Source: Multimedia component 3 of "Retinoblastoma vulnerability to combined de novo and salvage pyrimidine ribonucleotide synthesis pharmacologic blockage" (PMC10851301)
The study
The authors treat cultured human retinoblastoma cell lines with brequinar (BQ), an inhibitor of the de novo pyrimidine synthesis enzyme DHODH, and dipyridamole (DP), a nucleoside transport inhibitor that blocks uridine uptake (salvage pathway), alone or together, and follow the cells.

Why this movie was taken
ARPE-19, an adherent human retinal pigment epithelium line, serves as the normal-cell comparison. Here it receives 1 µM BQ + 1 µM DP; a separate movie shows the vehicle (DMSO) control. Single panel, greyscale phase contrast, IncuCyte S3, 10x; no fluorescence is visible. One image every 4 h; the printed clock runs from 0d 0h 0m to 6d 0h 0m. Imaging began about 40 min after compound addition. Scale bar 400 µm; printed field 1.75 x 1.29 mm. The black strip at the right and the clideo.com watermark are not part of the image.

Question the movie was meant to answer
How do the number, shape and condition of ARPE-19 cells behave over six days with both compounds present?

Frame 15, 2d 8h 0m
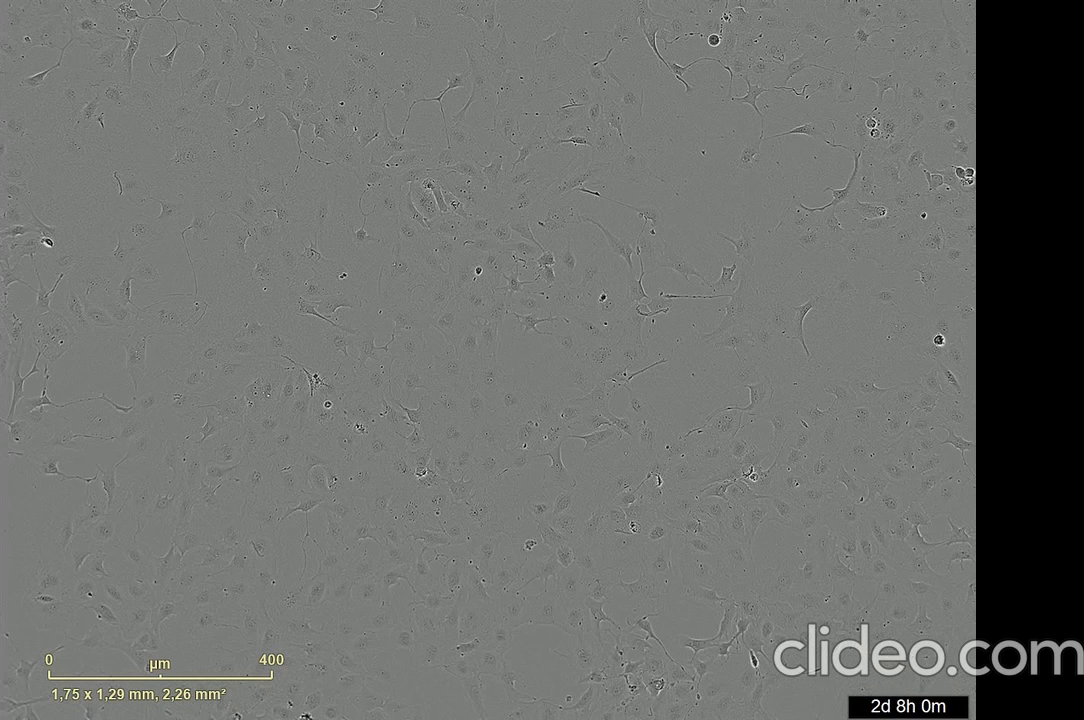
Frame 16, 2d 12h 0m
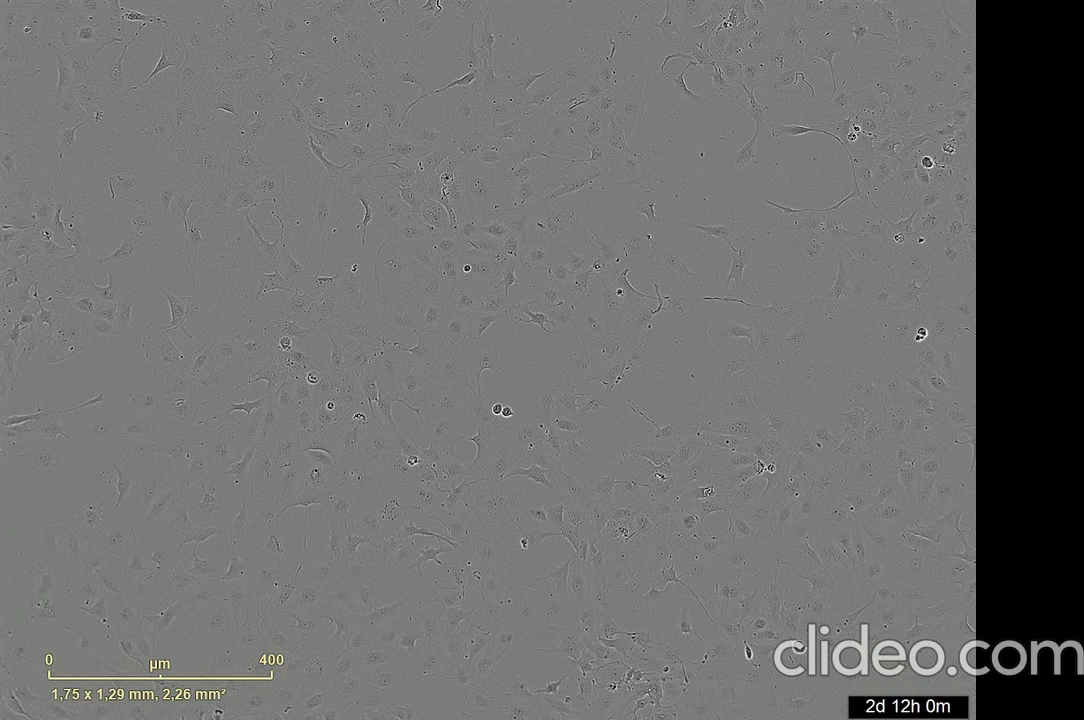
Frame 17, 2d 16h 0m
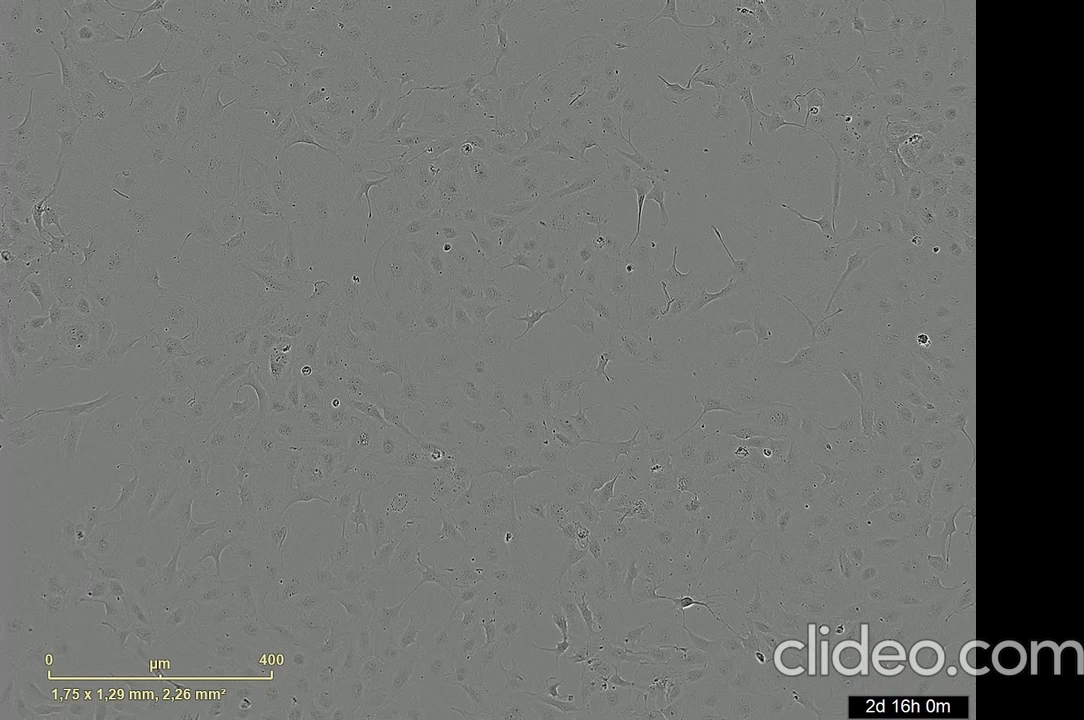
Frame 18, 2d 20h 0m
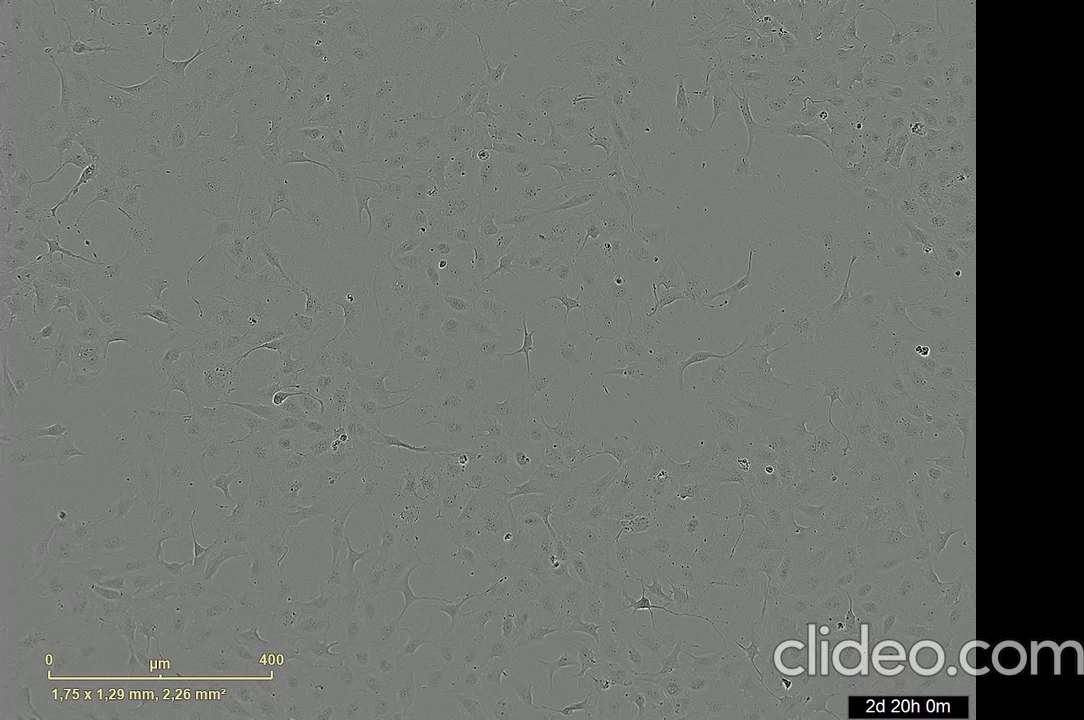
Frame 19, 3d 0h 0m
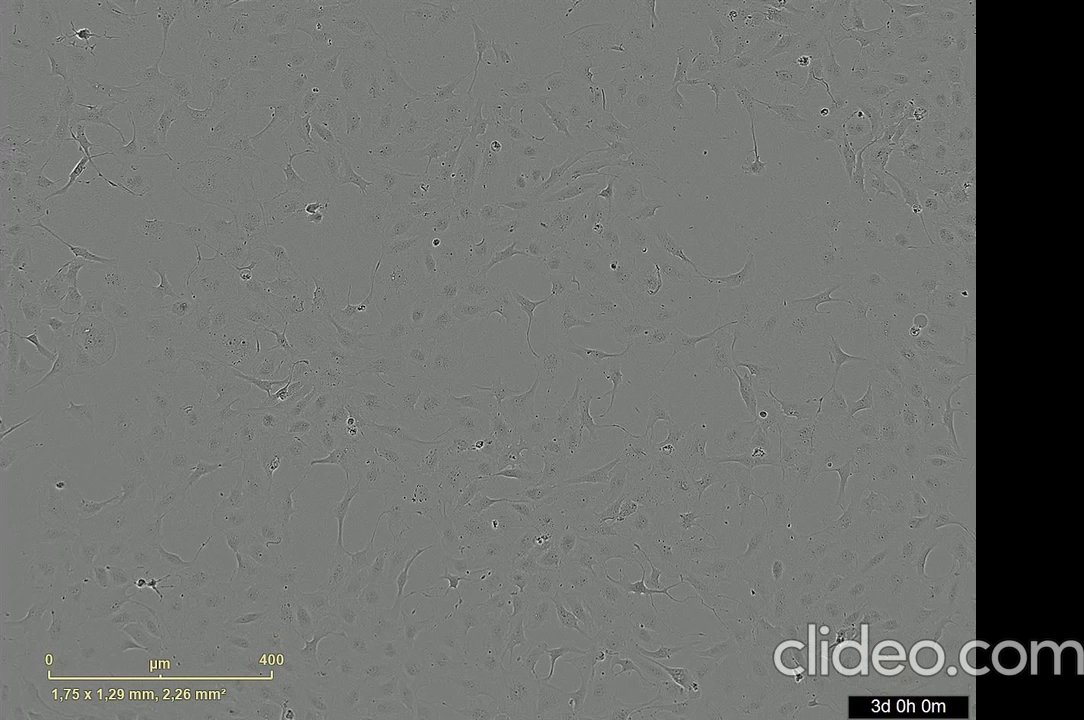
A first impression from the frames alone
Population stops expanding at about 52 h while free substrate remains. The notes put cell number about 75% above the start at 52 h and level to 144 h, while the vehicle reached nearly three times its start and closed its sheet. Substrate stays open, so contact inhibition is a poor explanation. Established: replication needs far more pyrimidine than upkeep does. Inference: pools diluted over about one division, or a slowly engaged checkpoint, hold survivors in a durable arrest. It is striking that normal cells stay attached and motile for almost four days after growth stops, with both supply routes targeted. One field per condition limits confidence.

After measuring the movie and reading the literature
Blocked retinal cells stop dividing but survive
In one filmed field, normal-type retinal pigment cells given two drugs that cut off their pyrimidine supply grew to about one and a half times their starting number, stopped dividing after two to three days with gaps still in the sheet, and were still attached at day six.

Pyrimidine nucleotides come from synthesis, which needs DHODH, and from uptake of uridine. This movie asks what happens to a normal-type retinal pigment line when brequinar and dipyridamole target both. The first reader saw growth stop at about 52 h with free substrate left, and proposed pool dilution or a checkpoint.

What is missing comes first. There is one treated field and one control field. No EdU, DNA content, p53, nucleotide, rescue or washout data exist for these cells, so the cause and the reversibility of the stop are untested.

The observation holds, with corrections. Counts rise from 243 to 370 by 52 h and reach 388 at 144 h; the vehicle goes from 254 to about 700. Fits give a break at 48-56 h at three thresholds. The rise is about 50%, not 75%. After the break the count drifts +11%, +2% or -20% depending on threshold; marker checks put the real plateau within about 10%. Gaps persist but shrink and are bridged. The vehicle also flattens, when crowded, so the evidence against contact inhibition is the treated density, just over half the vehicle's, and divergence on day 1.

To separate arrest from turnover I scored 384 shuffled tiles of transient bright objects; blinding was partial. Treated two-daughter figures run 9, 23, 3, 0, 0, 0 per window; vehicle 8, 18, 10, 3, 1, 0. Division ceases within the treated field. After 72 h the difference from the vehicle, 0 against 4, is not informative.

Timing partly supports the proposed mechanism. Growth is slow on day 1 (1.16x against 1.83x), nearly recovers on day 2 (x1.30 against x1.40), then ends. This would fit cells caught in S phase finishing late while others stay blocked, but that is inference; smooth dilution over one division fits less well. 'Motile' is weakly supported: late displacements are about 14 um per 4 h, like the crowded control.

The source already states that combination-treated ARPE-19 did not die and proliferated less while single drugs reached confluence, and shows this in Supplementary Fig 7C, Fig 5C and Fig 6D. It does not plot the growth curve or stop time. Related mechanisms are published: nucleotide-depletion G1 checkpoints and completion of division by cells already in S phase. DHODH inhibitors alone spare normal fibroblasts.

Overall the finding is real but ordinary: cytostasis, already stated by the authors, now dated in one field.

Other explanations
1. Ongoing division balanced by death. For: debris and blebbing objects are present. Against: 0 of 35 treated two-daughter figures fall after 72 h; YOYO-3 flat and dead cells few. With 4 h sampling some short mitoses are missed. About 4%.
2. Contact inhibition or medium exhaustion. For: the DMSO count flattens at a similar time; the gaps shrink; treated cells are spread; after 72 h mitoses are 0 treated against 4 DMSO, not a clear difference. Against: plateau density is about 53-57% of DMSO, gaps remain visible, and the two fields diverge on day 1 when both are sparse. About 8% as main cause; a late contribution cannot be excluded.
3. Counting artefact from late flat pale cells. For: +11% after 52 h at the loosest threshold; more missed cells late. Against: sub-field checks and loss of mitoses. About 5% as a full explanation.
4. Phosphodiesterase or other action of dipyridamole together with BQ. For: the paper itself raises it. Against: DP alone did not stop ARPE-19 reaching confluence. About 5%.
5. Field-to-field variation: only 1 of 5 imaged fields per well is shown. The paper's own statement and Supplementary Fig 7C agree in direction, but the 52 h timing rests on this field alone.

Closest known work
- PMC10851301 (source, opened), the nearest: same cells, drugs and movie; 'proliferated less' without death. Left over: only the timing (plateau at about 48-56 h, mitoses gone after 72 h), in one field.
- PMC9359916 (opened): brequinar blocks proliferation; in guanine-treated cells, those already partly through S phase divide while G1 cells enter S and cannot. Same logic of delayed stop; different perturbation, no dipyridamole.
- PMC7327477 (opened at passages; abstract): nucleotide depletion by IMPDH inhibition engages a checkpoint giving p21-mediated G1 arrest. It cites Linke et al. 1996, a reversible p53-dependent G0/G1 arrest from ribonucleotide depletion, which I saw only as a reference.
- PMC5856786 (opened): a DHODH inhibitor affects melanoma cells but hardly changes normal dermal fibroblasts at 48-49 h. Differs: here normal-type cells do stop, with salvage also blocked.
- PMC5707016 (opened): DHODH inhibitors act more on transformed than on primary or immortalised fibroblasts; 24 h exposure, one pathway.
- PMC7957697 (opened): DHODH inhibitor plus dipyridamole, toxicity limited to proliferating non-cancer cells; blood cells.
- PMC1977736 (abstract only): brequinar, uridine and dipyridamole on growth.

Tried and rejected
Frame difference as motility (no usable baseline). Template-match displacement: early values near chance. Bright-pixel count as a mitosis index: mixed with debris. Strict texture threshold for whole-field bare area: falls to about 0 by frame 37 while gaps are still visible, so unreliable, but it does not support large bare areas. Textured area in Weri-Rb1 movies: rises in both treated and DMSO and says nothing about number. Steady-state turnover: rejected on mitotic counts within the treated field, not on the treated-against-DMSO contrast after 72 h.

